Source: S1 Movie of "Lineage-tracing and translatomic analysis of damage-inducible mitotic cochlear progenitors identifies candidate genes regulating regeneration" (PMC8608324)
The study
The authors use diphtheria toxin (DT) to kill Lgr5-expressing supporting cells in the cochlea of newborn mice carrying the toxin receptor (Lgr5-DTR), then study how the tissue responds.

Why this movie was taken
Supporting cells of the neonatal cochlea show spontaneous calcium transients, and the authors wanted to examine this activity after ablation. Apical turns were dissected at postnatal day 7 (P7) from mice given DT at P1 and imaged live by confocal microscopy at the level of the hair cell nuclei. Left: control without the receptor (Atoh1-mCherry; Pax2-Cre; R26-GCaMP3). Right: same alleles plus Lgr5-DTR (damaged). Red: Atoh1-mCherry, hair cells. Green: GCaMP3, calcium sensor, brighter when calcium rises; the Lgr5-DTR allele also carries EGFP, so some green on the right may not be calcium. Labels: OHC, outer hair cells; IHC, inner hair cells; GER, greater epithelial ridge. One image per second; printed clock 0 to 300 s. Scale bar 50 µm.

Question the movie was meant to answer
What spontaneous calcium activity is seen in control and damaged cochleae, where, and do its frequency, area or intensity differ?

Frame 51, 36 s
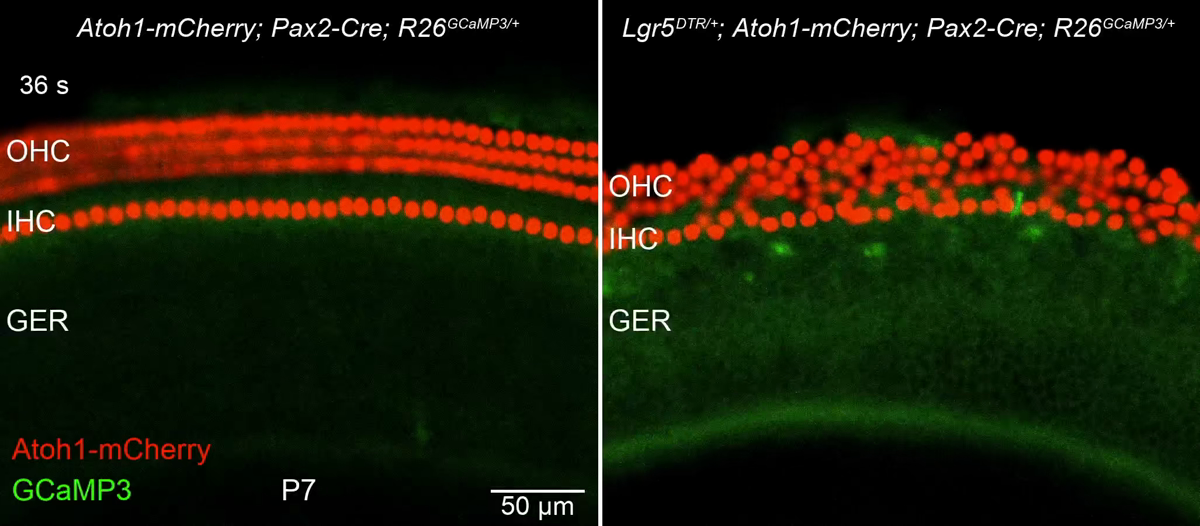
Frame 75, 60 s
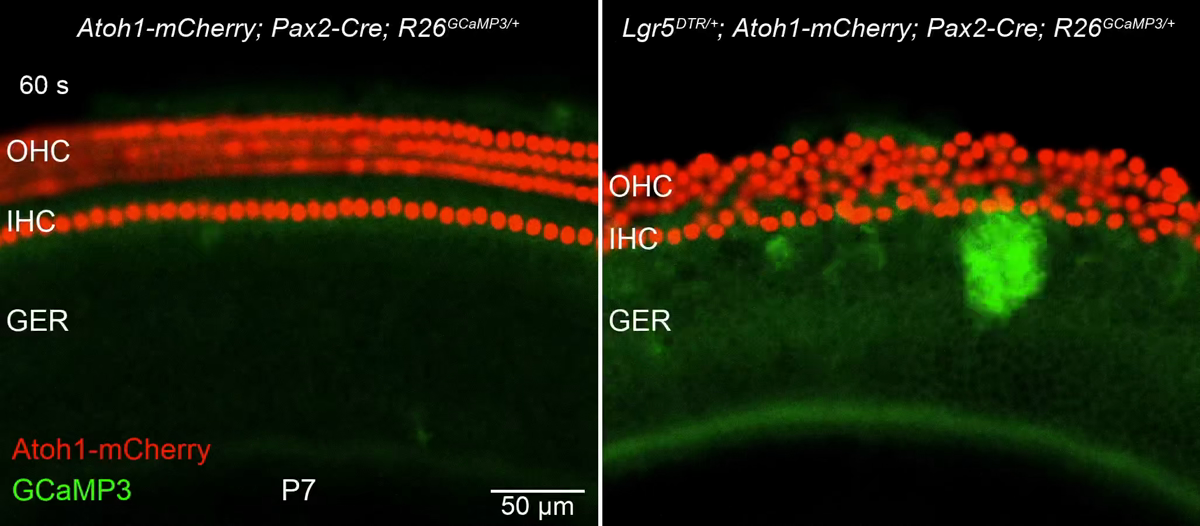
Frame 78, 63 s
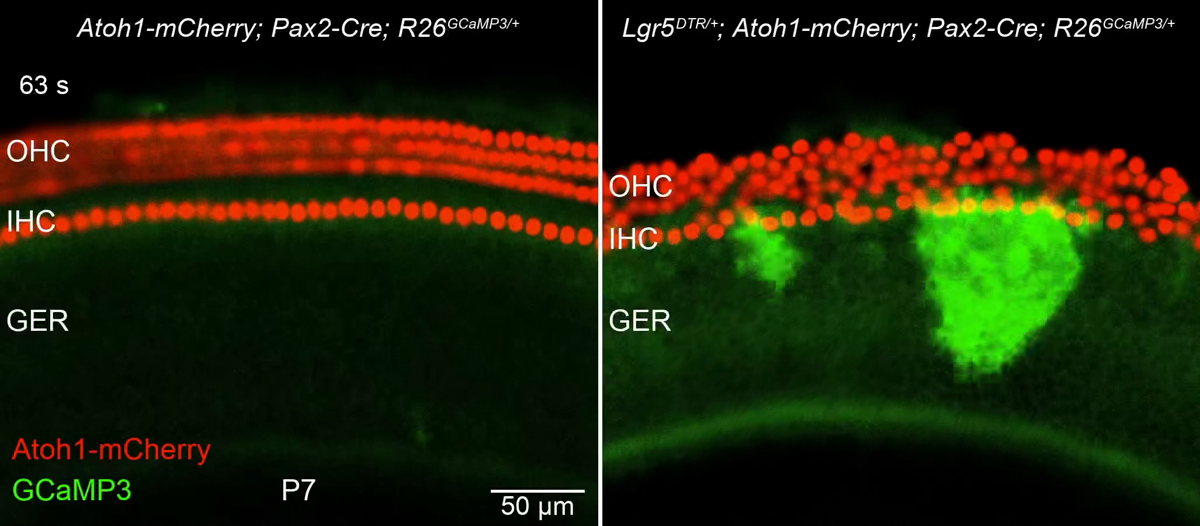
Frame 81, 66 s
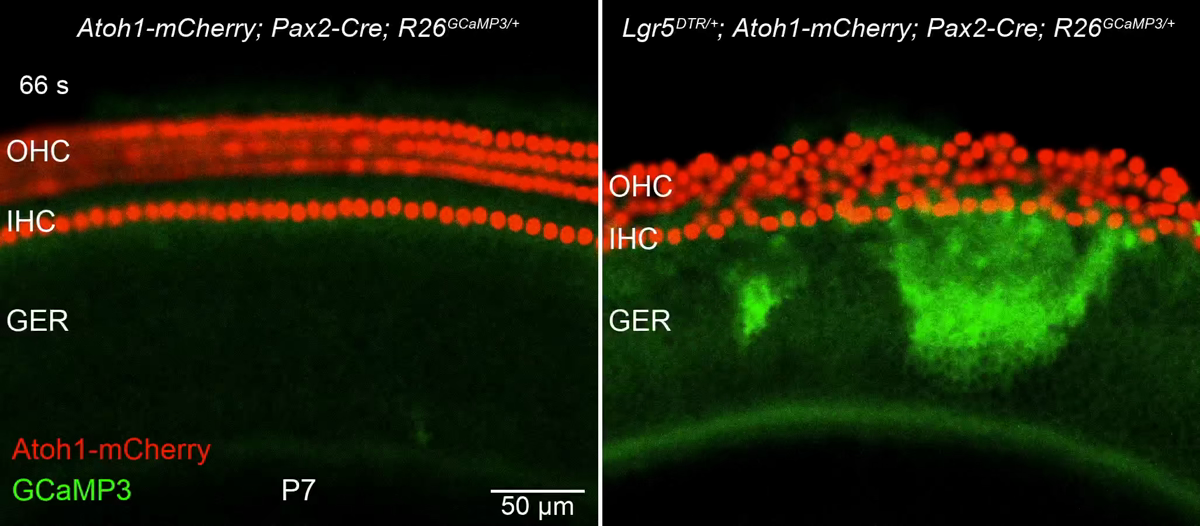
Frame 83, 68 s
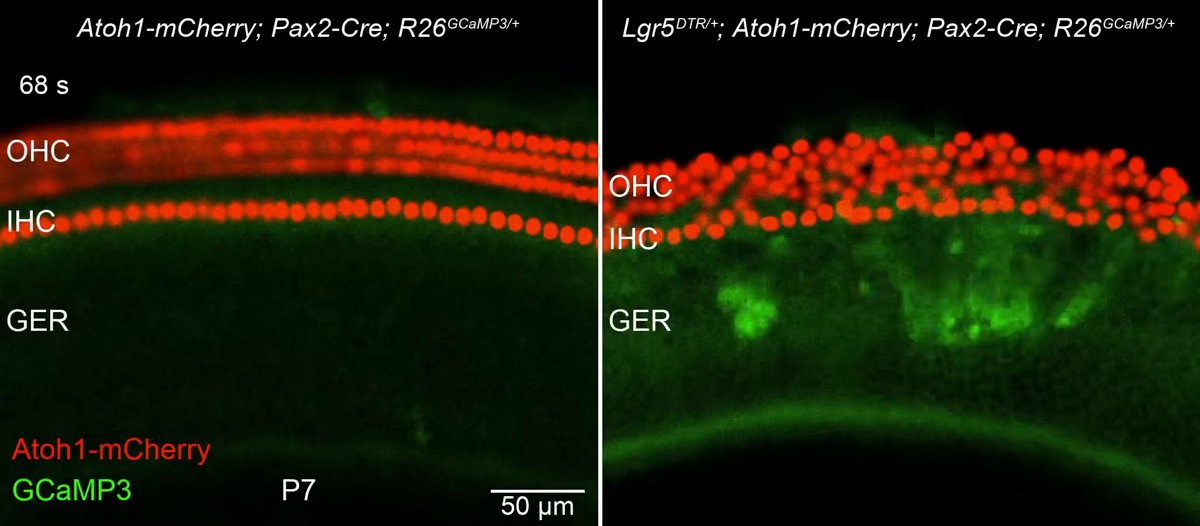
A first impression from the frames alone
A recurrent site beside the IHCs lies in the territory of several larger events. Frames: a near-single-cell spot is visible here at about 30, 36, 39, 48 and 60 s and again near 102, 183 and 192 s. Groups fire at or around the same place at 62-63, 174, 210 and 222 s. At 62-63 s the spot visibly grows into a group, and a weak spot preceded the 222 s group. The notes treated these as separate events. Inference: a fixed initiator, perhaps a cell with high ATP release or excitability, could trigger local waves, and removal of its neighbours may have unmasked it.

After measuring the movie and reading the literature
A flickering spot beside hair cells, unproven trigger
In one damaged mouse cochlea a spot beside the inner hair cells lights up again and again, but it was dark in the 5 seconds before 4 of the 6 larger calcium events that began near it, so it is not a dependable trigger.

The reader proposed that a spot medial to the inner hair cells is a fixed initiator of local calcium waves, unmasked by ablation. Nothing here can test ablation, ATP release or cell identity: there is one movie, with one control and one damaged panel.

The spot is real. It switches from about 70 to 120-160 grey levels over a quiet surround without sideways drift, so it is not static EGFP. The list of sightings overcounts: 30, 36 and 39 s are one plateau, 48 and 60 s another, 102 s a second peak in a third, and 183 and 192 s the tail of a response to the 174 s wave. Centroids show two sources 4-8 µm apart, one with three independent plateaus of 16-19 s and one with brief blips. That they are two cells is inference.

Six group events begin within 25 µm. In the 5 s before them the spot was lit for 2 of 6, and dark for 4 of 6. At random moments it would have been lit 46% of the time. At 174 s the wave starts 24 µm away and reaches the spot 1-2 s later; at 62, 210 and 221 s first light is mostly up and left of it. Five of 28 group origins lie within 20 µm where 2.8 are expected by chance (p=0.15).

Some results lean the other way. Brief blips came about 3 s before two group events, 62 and 221 s (2 of 6 blips, p=0.13), and nearby origins are slightly more numerous than expected. The spatial test would detect four true events of 28 only 35% of the time. So a dependable trigger is not supported, but an occasional one is not excluded.

Small recurrent spots occur elsewhere, and long plateaus at five other sites. I found none near the hair cells in the control panel, but a synthetic spot of +15 grey levels was missed 5 times of 5 there, and the control baseline is half as bright. A link to damage is therefore untested. Compression makes some durations approximate, though three plateaus survive an image refresh.

The paper outlines several group events here (Fig 4C') but counts only events spanning more than 3 inner hair cells, so single-cell spots are left out; S6 Fig has no calcium imaging. Single supporting-cell transients with random wave sources are known in undamaged cochlea, and border-cell transients over 10 s too.

Conclusion: a real, fairly ordinary recurrent site. What is left is a description of prolonged local plateaus in one damaged cochlea.

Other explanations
(1) Fixed initiator or ATP-releasing cell here (about 12%). For: blips about 3 s before 2 of 6 group events; origins slightly more numerous nearby than expected. Against: dark before 4 of 6; first light mostly off the spot; lit before group events no more often than at random moments, 2 of 6 against 46%. Unmasking by loss of neighbours is untested.
(2) A small excitable patch up and left (x about 737-765, y about 215-240) is the common origin (about 10%). For: first light at 62, 174, 210 and 221 s, 4 of 6 events, lies there. Against: the patch was chosen after looking; origins spread over about 15 µm; the busiest window in the strip (7 of 28) is not unusual.
(3) Stressed or dying cell, or a non-epithelial cell (about 8%). For: long plateaus in damaged tissue. Against: full return to baseline each time; no death marker; the control comparison is weak.
(4) Codec holding of brief signals as the whole effect (about 2%), or partly lengthening some plateaus (possible). For: unchanged frames. Against: some plateaus survive refreshes; 1-2 s blips are resolved.
(5) Static Lgr5-EGFP: rejected, the spot switches on and off.

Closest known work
Nearest: PMC6077211 (passages read). Single inner supporting cells show non-propagating calcium transients, 8.5 ± 3.7 s (n=12), beside small and large waves; wave sources random. Differs: undamaged tissue, Fluo-8, shorter events; repeated plateaus at one site not described in the passages read. What is left as new is only one site with 3 independent 16-19 s plateaus, plus plateaus at 5 other sites, in one damaged cochlea.
PMC8455828 (passages read): P4 inner border cells with spontaneous transients often over 10 s, some passing to 1-3 cells; undamaged.
PMC13402436 (passages read): in rat, rare, very bright hotspot waves start from individual supporting cells, mostly near IHCs at P4-5, and precede a fast stripe and other waves. Closest to the proposed trigger; this spot is local and was dark before 4 of 6 nearby events.
PMC7015667: P2RY1 mechanism. PMC11695946: IHC activity in vivo. PMC10899329: damage-evoked waves. Passages read in each.

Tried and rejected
Along-row and two-dimensional random-site tests: no significant excess, low power. Shift tests of timing, both sources together and apart, both directions: no significant lead or lag; the first version omitted two peaks. Recurrence of small events against random sites: p=0.14. Control absence as evidence for a damage effect: dropped after the sensitivity test failed at +15. Static EGFP, drift and codec as whole explanations. Automatic 3D labelling merged the 46 s spot with the giant event; split by hand for the tests. The plateau finder also gave edge hits along the lower green band, ignored.

